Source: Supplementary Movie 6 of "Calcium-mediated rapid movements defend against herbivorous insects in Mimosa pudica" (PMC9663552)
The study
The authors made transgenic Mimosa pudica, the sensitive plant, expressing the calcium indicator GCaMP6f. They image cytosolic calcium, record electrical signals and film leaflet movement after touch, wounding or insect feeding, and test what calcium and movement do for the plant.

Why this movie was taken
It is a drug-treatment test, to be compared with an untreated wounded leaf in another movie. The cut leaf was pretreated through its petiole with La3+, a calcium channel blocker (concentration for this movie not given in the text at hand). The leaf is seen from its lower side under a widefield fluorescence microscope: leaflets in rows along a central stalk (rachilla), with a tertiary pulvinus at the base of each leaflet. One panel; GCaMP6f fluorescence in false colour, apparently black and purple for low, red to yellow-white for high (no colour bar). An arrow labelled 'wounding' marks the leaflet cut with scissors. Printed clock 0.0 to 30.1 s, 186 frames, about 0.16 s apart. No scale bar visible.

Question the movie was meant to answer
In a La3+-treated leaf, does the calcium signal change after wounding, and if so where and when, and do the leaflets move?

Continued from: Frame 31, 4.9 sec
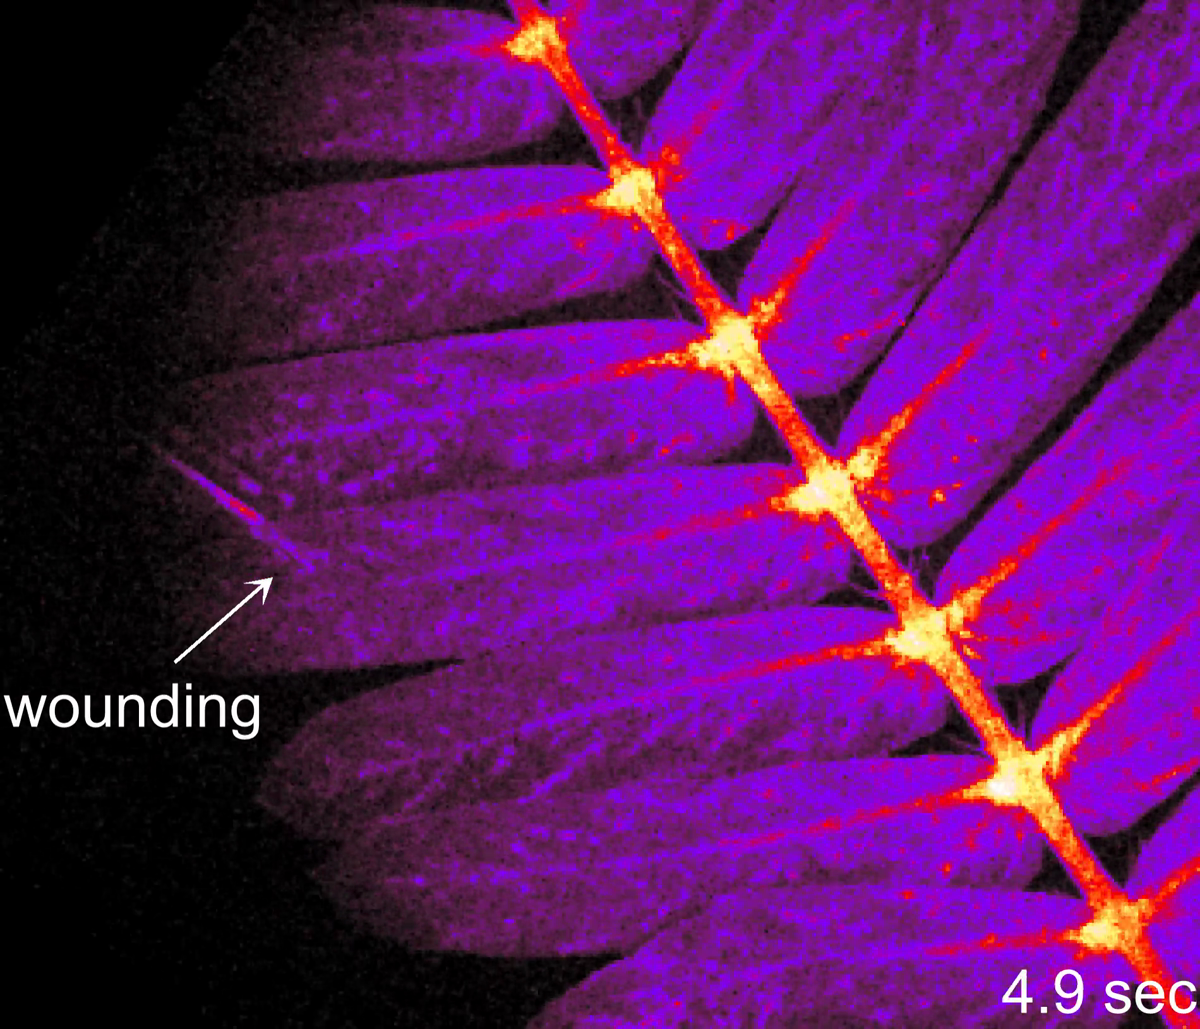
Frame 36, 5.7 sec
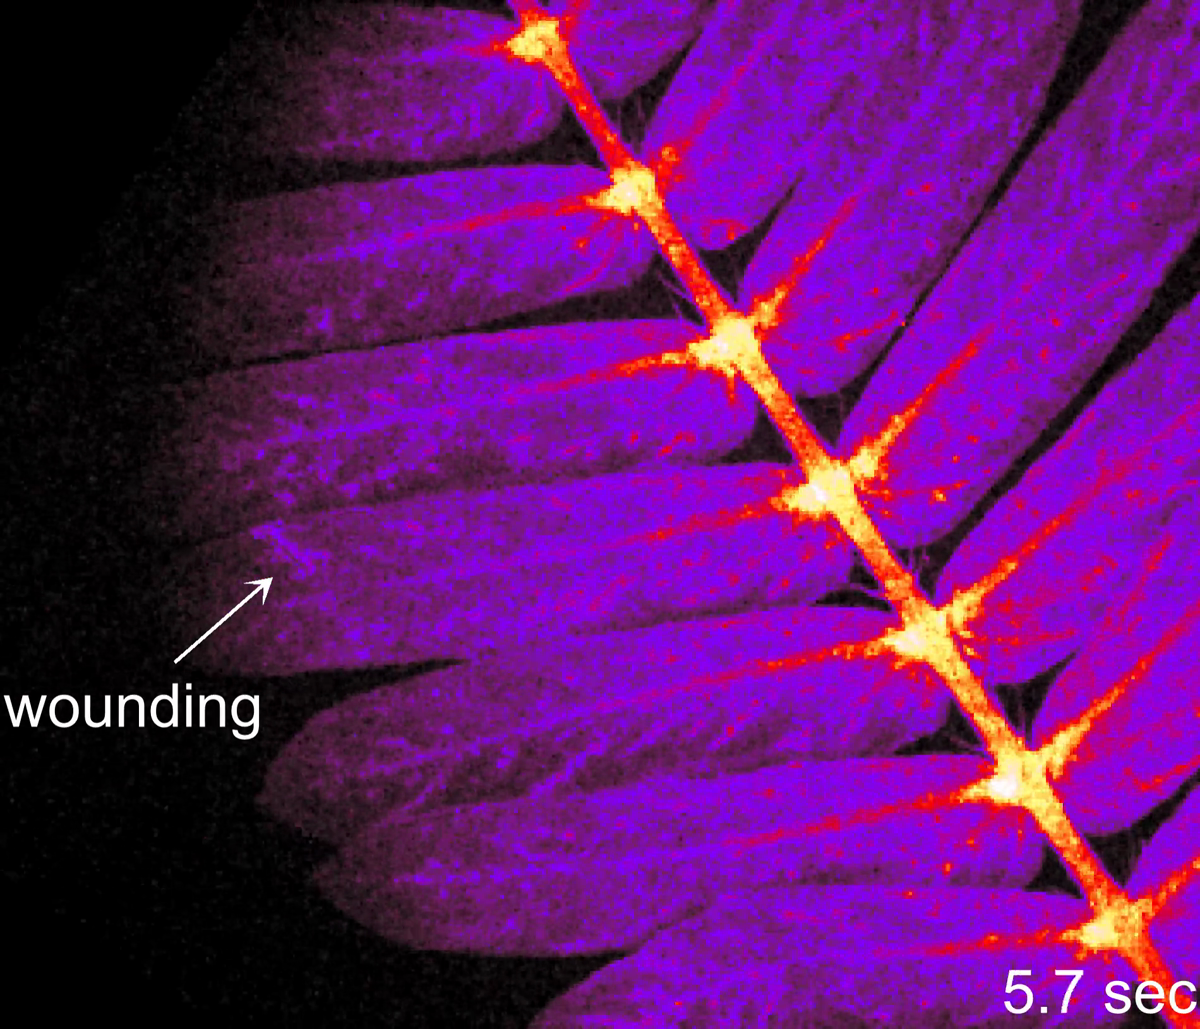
The wounded leaflet is now free of the scissors, and the leaf stays mechanically quiet. The tool's reflection disappears by 5.1 s, yet the rachilla and pulvini hold the position they had reached at 4.9 s. This favours elastic recoil over pushing for the preceding swing, since a pushed leaf should have sprung back on release.

The slit and its bright edges stay fixed in the target leaflet's tip, so they belong to the tissue. The edges are clearly brighter than this tissue was before the cut and may report a small calcium rise in damaged cells, although scattered light from a torn edge would look similar. In the study's untreated leaf (Movie 5), the wound also brightens within about half a second of the cut, so an early local rise is plausible here.

The target midvein carries no advancing GCaMP6f front, and the leaflets stay open. Near 5.5 s every tissue in view, including uncut leaflets on both sides of the rachilla, brightens slightly in the same few frames. No signal spreading from the wound would arrive everywhere at once, so this is probably more light reaching the leaf. It is too early to judge La3+: less than a second has passed since the scissors left.

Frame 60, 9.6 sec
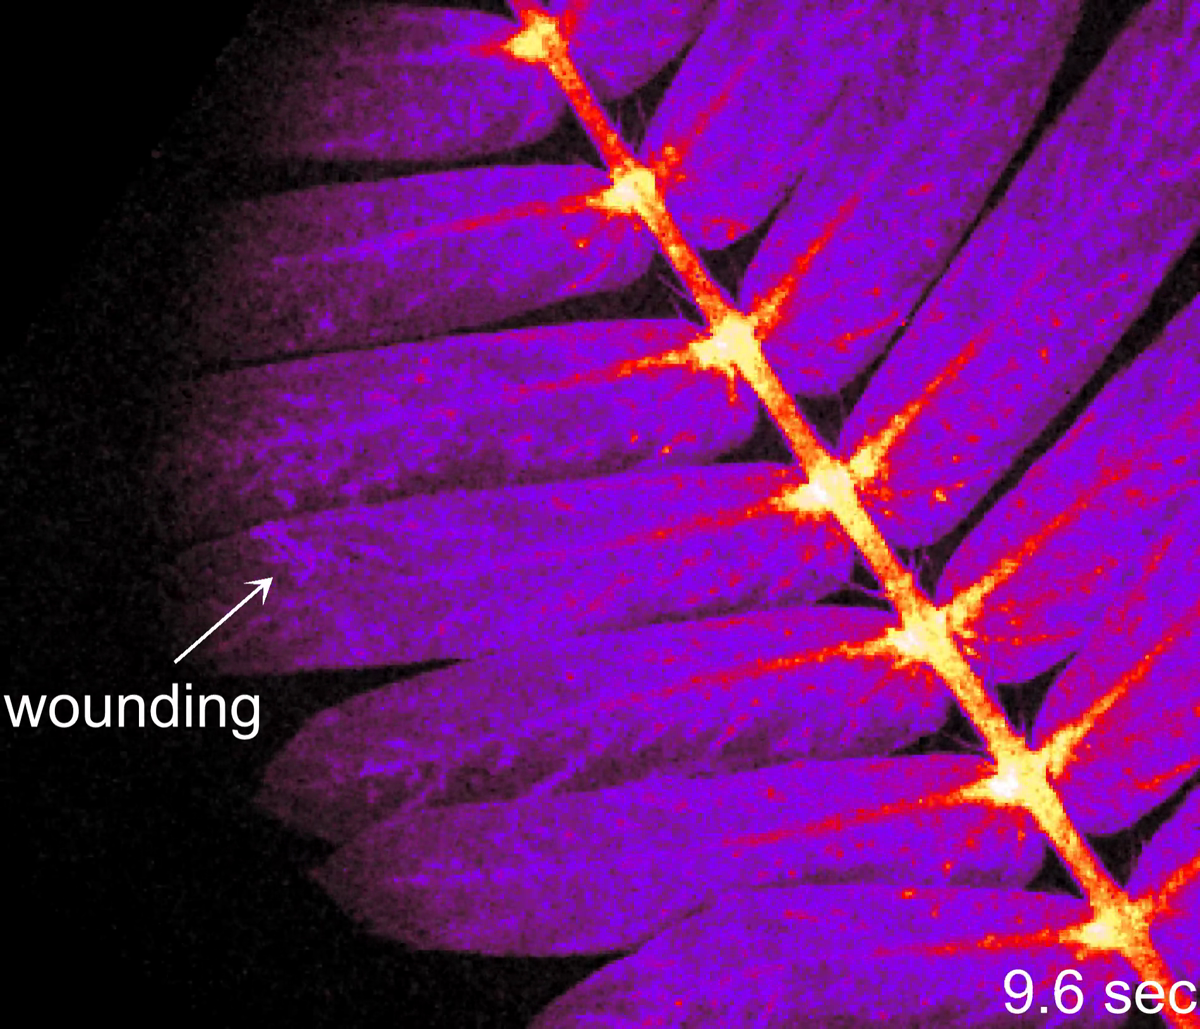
The cut tissue is becoming more active while the rest of the leaf stays quiet. The slit's edges brighten further by 9.6 s, and the tissue just inside the slit, along the cut margin, begins to rise above the rest of the blade over roughly the first tenth of the way to the pulvinus. This is probably a weak calcium rise in cells next to the wound, from leak through torn membranes, release from internal stores, or channels La3+ has not fully blocked. Leaked sap or relaxing torn tissue could look similar.

A second small step, near 7.3 s, again brightens blades, veins, rachilla and pulvini of every leaflet in the same frames. Because it has no starting point and no direction, it is probably illumination rather than calcium.

The target midvein shows no front of its own, and every leaflet keeps its angle, so the motor cells have kept enough turgor to hold the blades apart. About 4.5 s of silence here does not yet show a block: in the study's untreated leaf (Movie 5), the signal also stayed near the wound for about 8 s before running along the midvein.

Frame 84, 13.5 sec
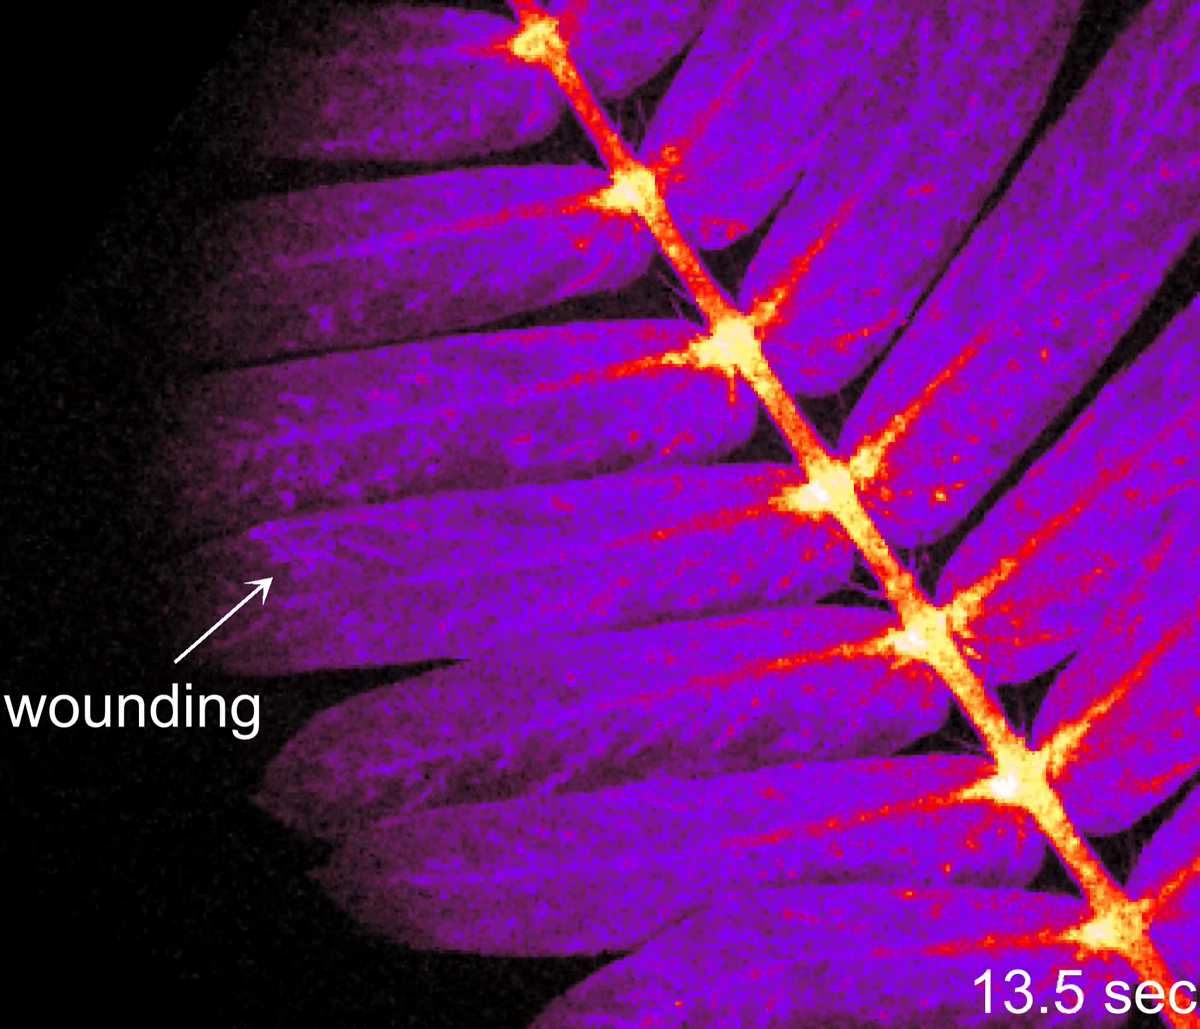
A weak signal is now moving out of the wound, but along the leaflet's margin rather than its midvein. GCaMP6f brightens in a narrow strip on the cut side, and in small veins or cells just inside the slit. Its front advances toward the leaflet base, reaching about a quarter of the way from the slit to the pulvinus by 13.5 s. The matching margins of uncut leaflets stay flat, and so does this leaflet's opposite margin, so a focus or lamp change does not explain it. It is probably cytosolic calcium rising from cell to cell, perhaps in response to substances released by damaged cells. Sap creeping along the margin is an alternative that the indicator alone cannot exclude.

The target midvein, its pulvinus and the rachilla change no more than flicker, and every leaflet keeps its angle. In the study's untreated leaf (Movie 5), the wound signal enters the midvein at about this delay, some 8 s after the cut. La3+ may therefore be failing to stop local spread while blocking entry into the fast vascular route. The slit also seems to stop short of the midvein, so the cut may have reached that route poorly.

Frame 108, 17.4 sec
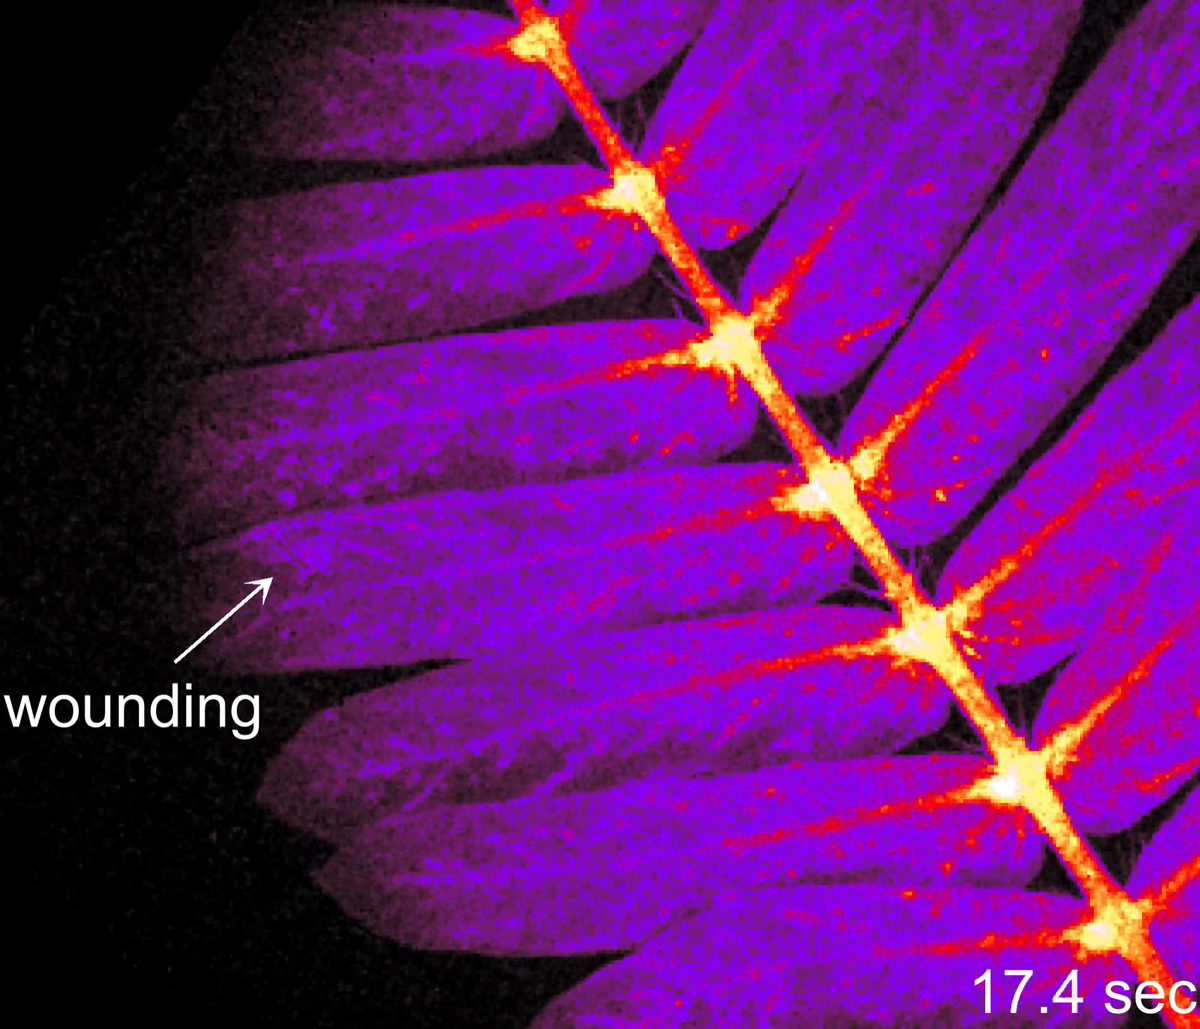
The marginal signal keeps creeping toward the leaflet base, while the midvein and motor cells remain unexcited. The GCaMP6f front covers about a third of the distance from the slit to the pulvinus by 17.4 s. Over its main advance it gains only about 3% of that distance per second, less than half the relative speed of the midvein signal in the study's untreated leaf (Movie 5). A slow front confined to blade tissue fits cell-to-cell spread better than vascular conduction. In Arabidopsis, local wound waves also run far slower than vascular ones (PMC9586480), although the route here is not proven to be the same.

The slit's edges have stopped brightening, and some parts are fading, as expected if damaged cells are recovering, leaking indicator or dying. The slit itself stays visible as a thin dark line.

The pulvini and rachilla stay within flicker, and every leaflet keeps its angle and its gaps, so the motor cells show no turgor loss. That is not yet decisive: about 12 s after its cut, the untreated leaf's signal was still travelling in the midvein. What does differ already is the route, since this midvein carries nothing detectable.

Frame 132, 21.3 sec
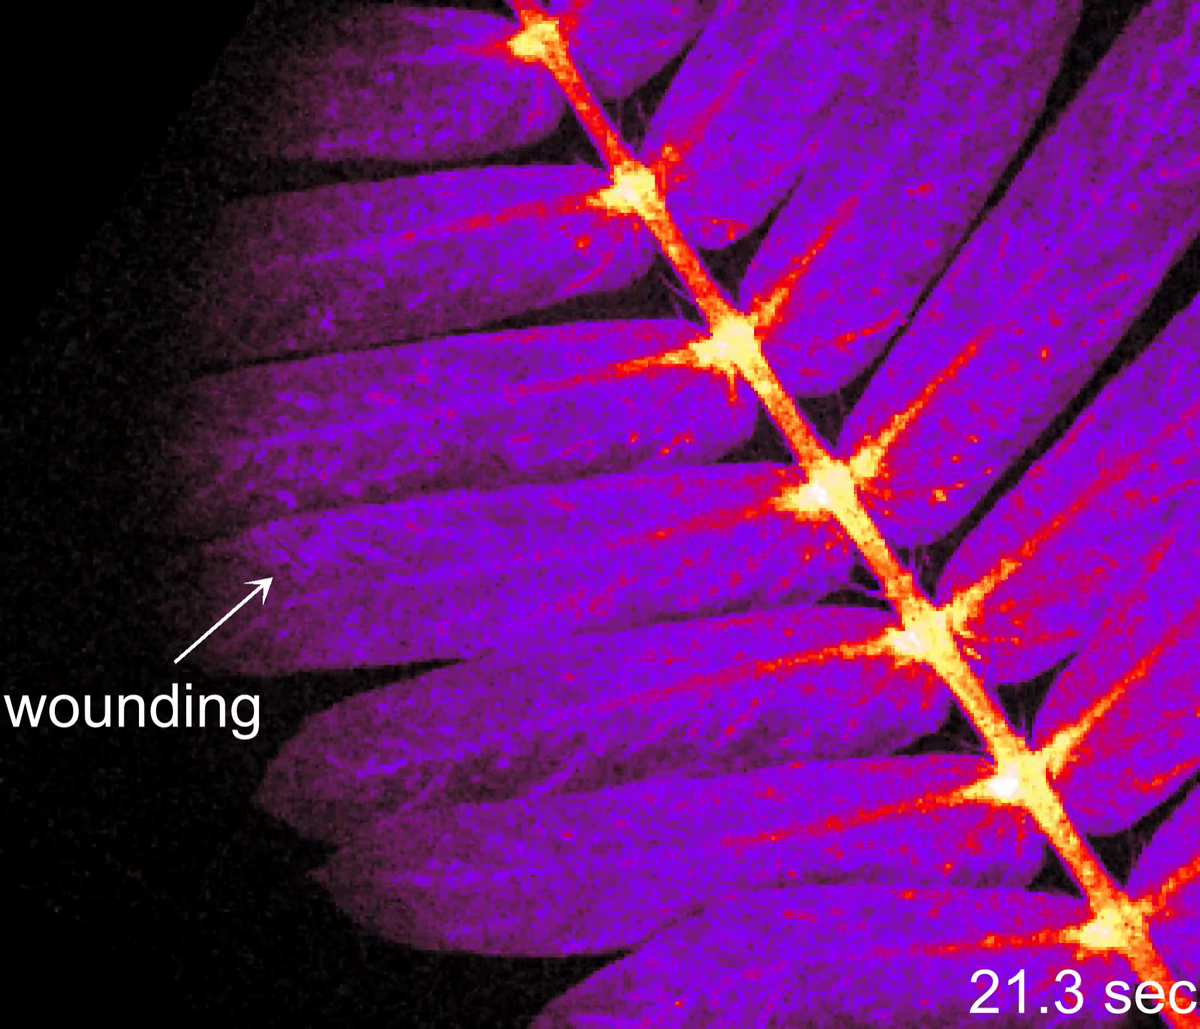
The marginal signal slows and stalls. Its front gains little ground after 17.4 s and stops a little over a third of the way from the slit to the pulvinus, with tissue beyond it still at its earlier level. GCaMP6f remains raised behind the front, whereas the slit's edges continue to fade, so activity is dying down at the wound while it persists further in. Dilution of a released substance, or too little calcium entry under La3+ to renew the signal from cell to cell, could each explain why it fails to go on.

The target midvein, its pulvinus and the rachilla vary only within flicker, and no rise starts in neighbouring leaflets. The blades keep their angles and gaps, so the motor cells still hold their turgor. About 16 s after the cut, this is close to when the study's untreated leaf (Movie 5) has its signal arrive at the pulvinus, so the lack of any midvein signal now counts strongly.

Because the leaflets remain open, La3+ has not itself made the motor cells lose turgor. La3+ blocks many kinds of calcium-permeable channel, so the channel involved cannot be named.

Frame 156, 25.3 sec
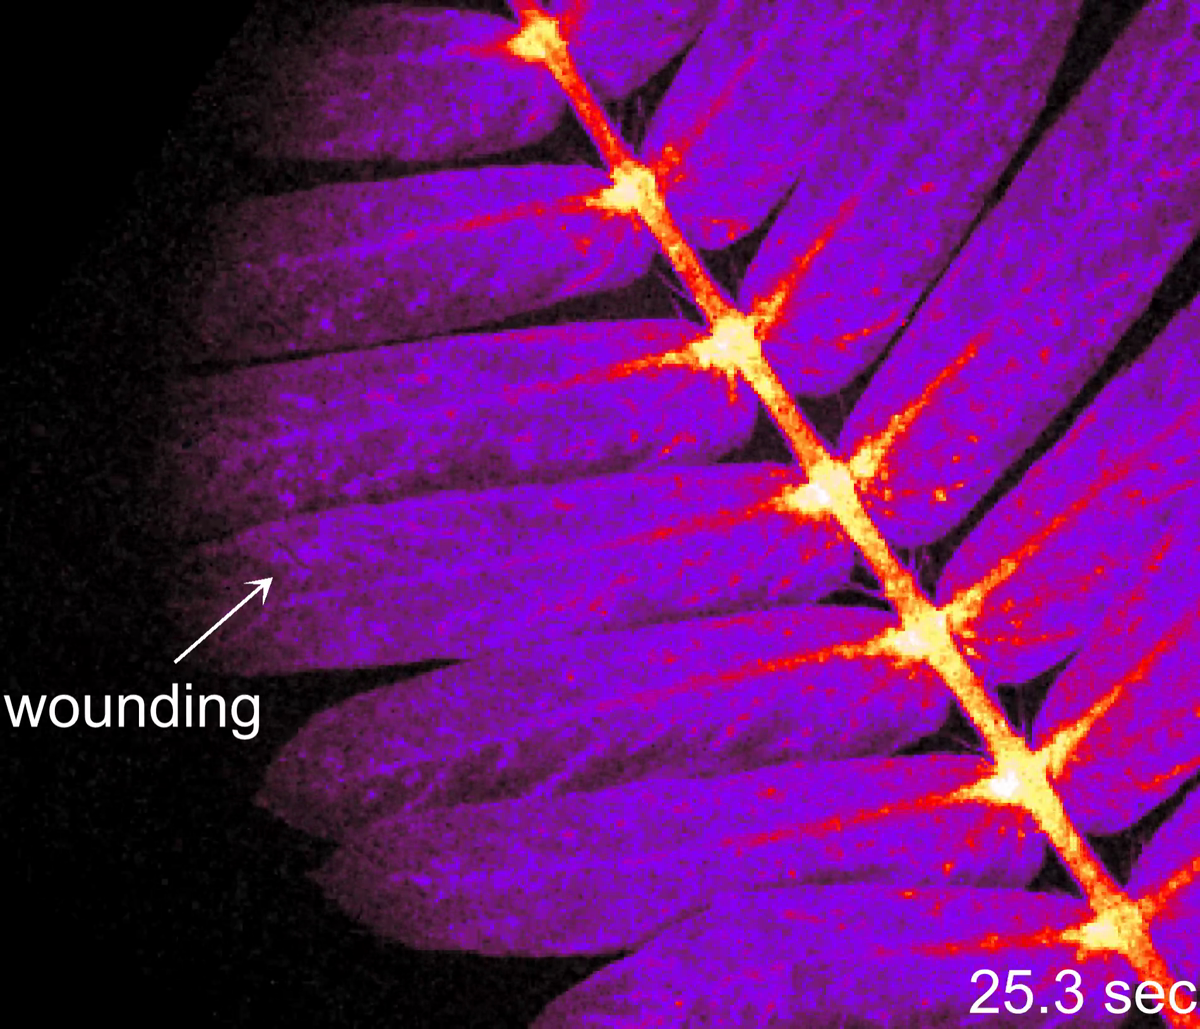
The leaf still does not fold, about 20 s after the scissors left, and its marginal signal goes no further. The front stays a little over a third of the way to the pulvinus; the tissue nearest the slit is now fading, so the raised GCaMP6f signal is left mainly at the far end of the strip. The target midvein, pulvini and rachilla stay within flicker, and the leaflets keep their angles and gaps.

This is the first interval in which the comparison is decisive. In the study's untreated leaf (Movie 5), the signal reached the pulvinus about 17 s after the cut, the pulvini flared, folding began almost at once, and several leaflet pairs were closing by 20 s. Here neither step occurs at the same delay, which fits La3+ blocking long-range spread, with the caution that the two cuts need not be equal.

In Arabidopsis, wound calcium signals need glutamate receptor-like channels to spread through the vasculature (PMC12411437). A similar calcium-entry step may be what La3+ blocks here, but this movie cannot identify it.

